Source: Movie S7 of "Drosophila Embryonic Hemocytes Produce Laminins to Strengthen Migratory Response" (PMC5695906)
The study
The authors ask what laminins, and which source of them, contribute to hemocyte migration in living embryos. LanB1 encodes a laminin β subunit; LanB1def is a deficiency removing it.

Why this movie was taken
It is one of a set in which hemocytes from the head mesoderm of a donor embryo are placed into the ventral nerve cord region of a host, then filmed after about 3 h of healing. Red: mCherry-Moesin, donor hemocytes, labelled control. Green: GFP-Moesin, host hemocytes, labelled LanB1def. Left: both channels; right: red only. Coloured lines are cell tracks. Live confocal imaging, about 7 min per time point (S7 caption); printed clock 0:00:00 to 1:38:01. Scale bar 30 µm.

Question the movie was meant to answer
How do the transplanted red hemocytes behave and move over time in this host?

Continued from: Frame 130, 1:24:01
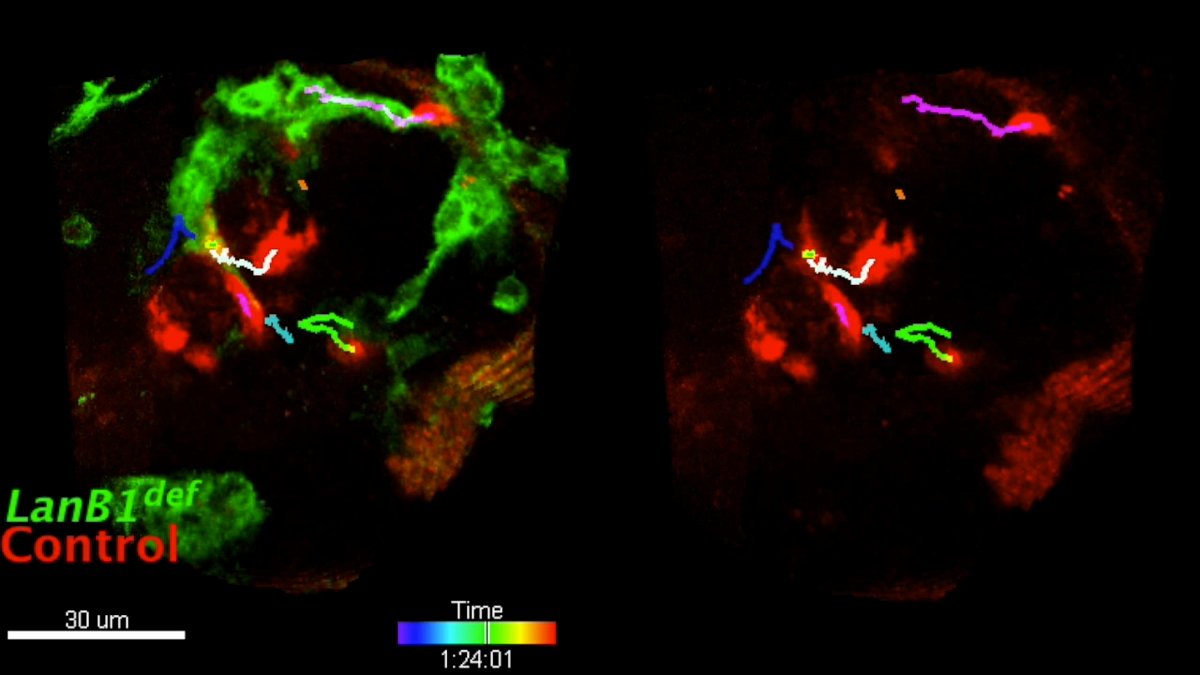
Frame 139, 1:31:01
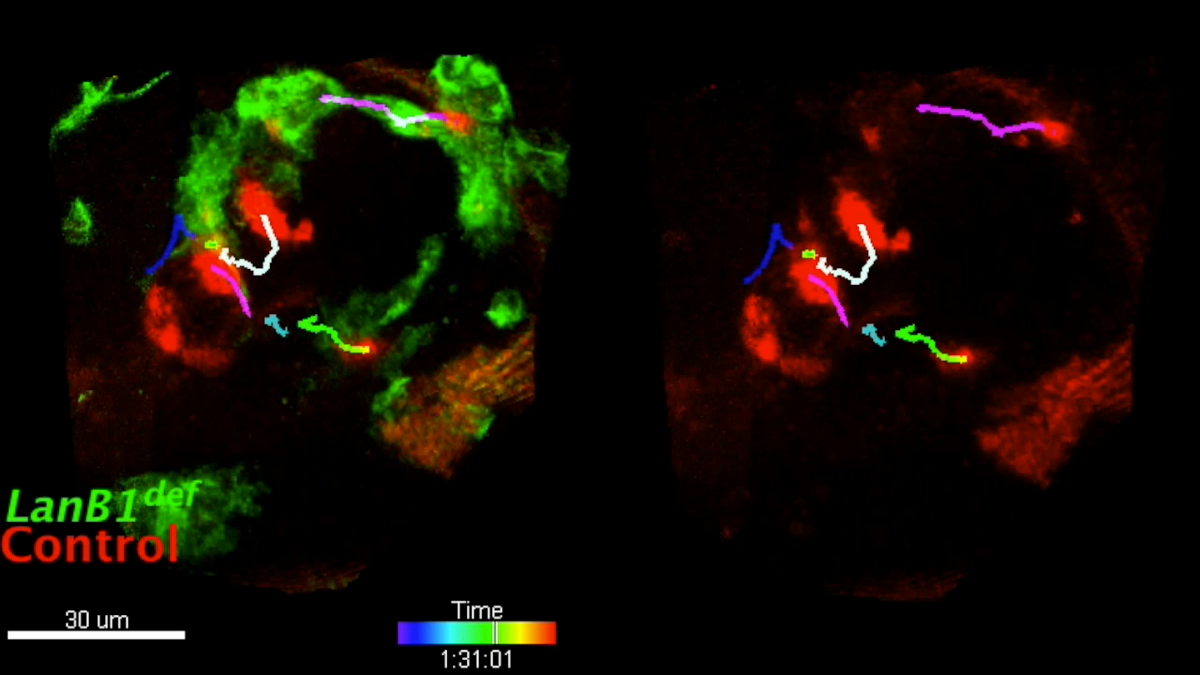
Donor hemocytes now reorient. The compact body turns back along the inner side of the host band, its track gaining about 6 µm (near 0.9 µm/min) as its forked front shrinks to a small foot. My reading of that front as an anchor for travel into open ground therefore no longer holds: the cell has probably dropped the protrusion and built a new front, and the host band itself may offer grip or guidance.

The elongated cell retracts its rear and rounds up against the host band, about 6 µm further along, while the trailing cell continues 2 to 3 µm the other way. Both partners separating strengthens the case for contact repulsion. The split rounded body re-forms a curved arm.

Host cells also break a link: the process joining the opposite arc to the lower spindle is gone. Several hollow host cells fill in together and the striated tissue changes, so a depth shift may explain those hollows, weakening my persistent-vacuole reading.

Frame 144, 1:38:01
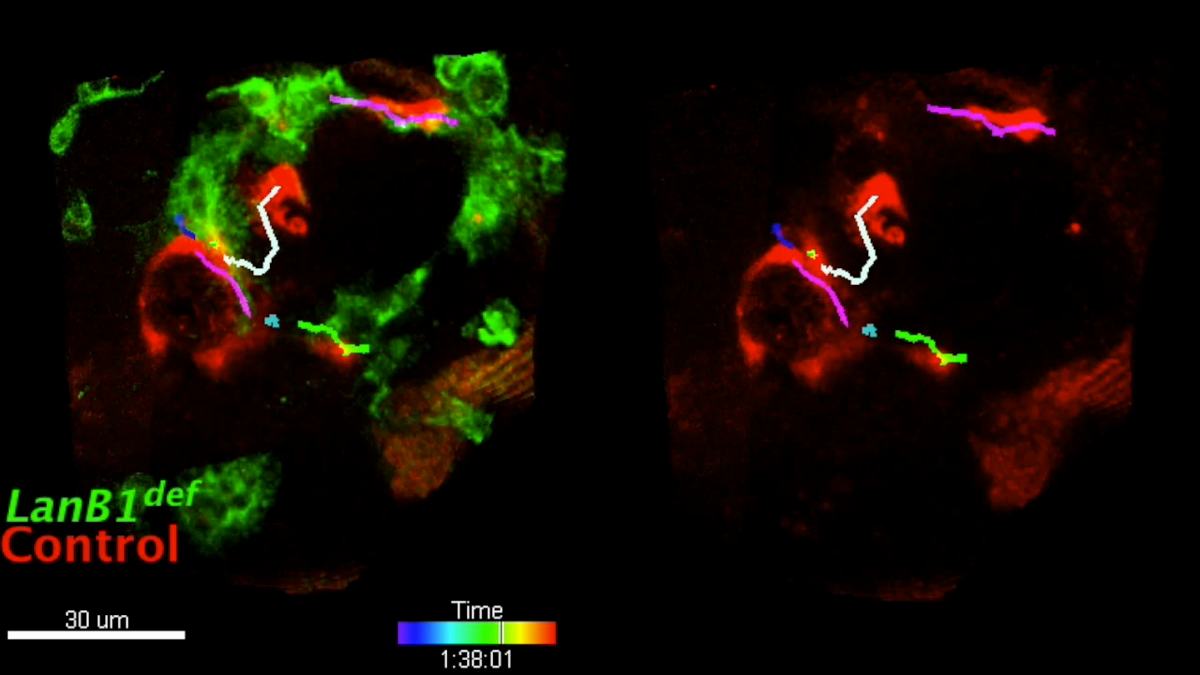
Control donor hemocytes stay motile to the end of the recording (98 min), but their directions prove reversible. The trailing cell's mCherry-Moesin lies about 5 µm back toward its former partner, so its retreat was not sustained, weakening my case for lasting contact repulsion. The outer donor cell respreads about 13 µm along the host arc, back over its own path, which cuts its displacement since 35 minutes from nearly 30 µm to about 21 µm. The compact body gains another 5 µm (near 0.7 µm/min), while its foot curls into a small hook, possibly an engulfing cup.

The elongated cell keeps going the same way: its track now runs about 14 µm along the host band in 21 minutes (near 0.7 µm/min), and it flattens over the top of a smooth, nearly complete ring around a 16 µm space with faint signal inside. The ring's recurrence in this place favours cells stretching around an unlabelled structure, or a thin spread sheet, over chance contacts.

Host cells show cortical GFP-Moesin rings as the striated tissue also changes, so depth still confounds those hollows, but an mCherry-Moesin speck still lies within a host cell of the opposite arc, as an engulfed donor fragment would. Control donor cells can therefore migrate here, some over tens of micrometres, while others gain little. In a companion control-into-control graft most tracked donor cells also covered under 10 µm in their first 34 minutes, so limited movement cannot simply be assigned to missing host laminin.

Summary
Hemocytes are macrophages that crawl on actin-rich protrusions and also secrete basement membrane. By the labels, control donor cells (mCherry-Moesin) can make laminin and the LanB1def host cannot. At 0 min, donor cells sit in small groups against the host hemocytes. By 14 to 21 min they crawl, the fastest covering about 11 µm before stalling. From 35 to 56 min, the donor arch forms a ring, spreads into a sheet at 42 min, contracts, then separates into several bodies. From 35 to 91 min, the outer donor cell moves nearly 30 µm along the host arc by stretching and retracting its rear, then spreads partly back. From 56 to 98 min, one compact body extends a process, advances toward it, then turns back along the host band, ending about 13 µm from its 56-minute position, and from 77 min an elongated donor cell travels about 14 µm along the band's other side. Another donor cell meets a neighbour at 56 min, backs away by 77 to 91 min, and partly returns by 98 min. Host hemocytes also protrude, break and re-form links, so both populations remodel their actin throughout. Image depth may account for some cells' appearances and losses.

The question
Partly answered. The transplanted hemocytes survive, protrude and crawl for 98 min, as the 0:35, 0:56, 1:17 and 1:38 frames show. Credible track steps run near 0.4 to 0.9 µm/min, slow beside the one to a few µm/min commonly reported for wild-type cells, though 7-minute sampling hides detours. Direction often reverses, and several cells stay near the graft; the outer donor cell, the compact body and the elongated cell are the clearest movers. The 1.6 µm/min jump by 35 min may be a linking error. The movie cannot show whether the donors' own laminin enables this movement, or its absence from the host limits it: there is no laminin signal and few cells are tracked. In a companion control-into-control graft most tracked donor cells also spanned less than 10 µm in the first 34 min, so grafting, crowding or the site may slow cells whatever the host's genotype. A companion graft with the opposite labels fits the reversed caption, which supports the labels used here.

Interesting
First, donor cells repeatedly curve around a space 12 to 16 µm wide beside the host band (0:35, 1:17, 1:38). They could be stretching around an unlabelled structure, or be the edge of a thin sheet. Recurrence is clear, cause uncertain. A membrane or nuclear marker with deeper z-stacks would distinguish these.

Second, a donor cell approaches a neighbour, touches it and reverses, leaving a hairpin track (0:56, 1:17), while the neighbour leaves the other way along the host band. This could be contact inhibition of locomotion, which drives hemocyte dispersal in wild-type embryos (PMC4398973); confidence is low, because its signal is weak, it later drifts back, and the stages of that response last only minutes. Imaging microtubules and actin every few seconds during many collisions would test it.

Third, host hemocytes outline a space about 25 to 35 µm across that stays mostly free of labelled cells, and the three clearest donor movers travel along this arc or band. A tissue surface, matrix or host-cell contact could guide both populations. A similar unlabelled space bordered by host cells appears in the control-into-control graft, so it probably reflects anatomy more than laminin loss. The arc is clear, guidance tentative. Matrix labelling and ablation of host cells would help.

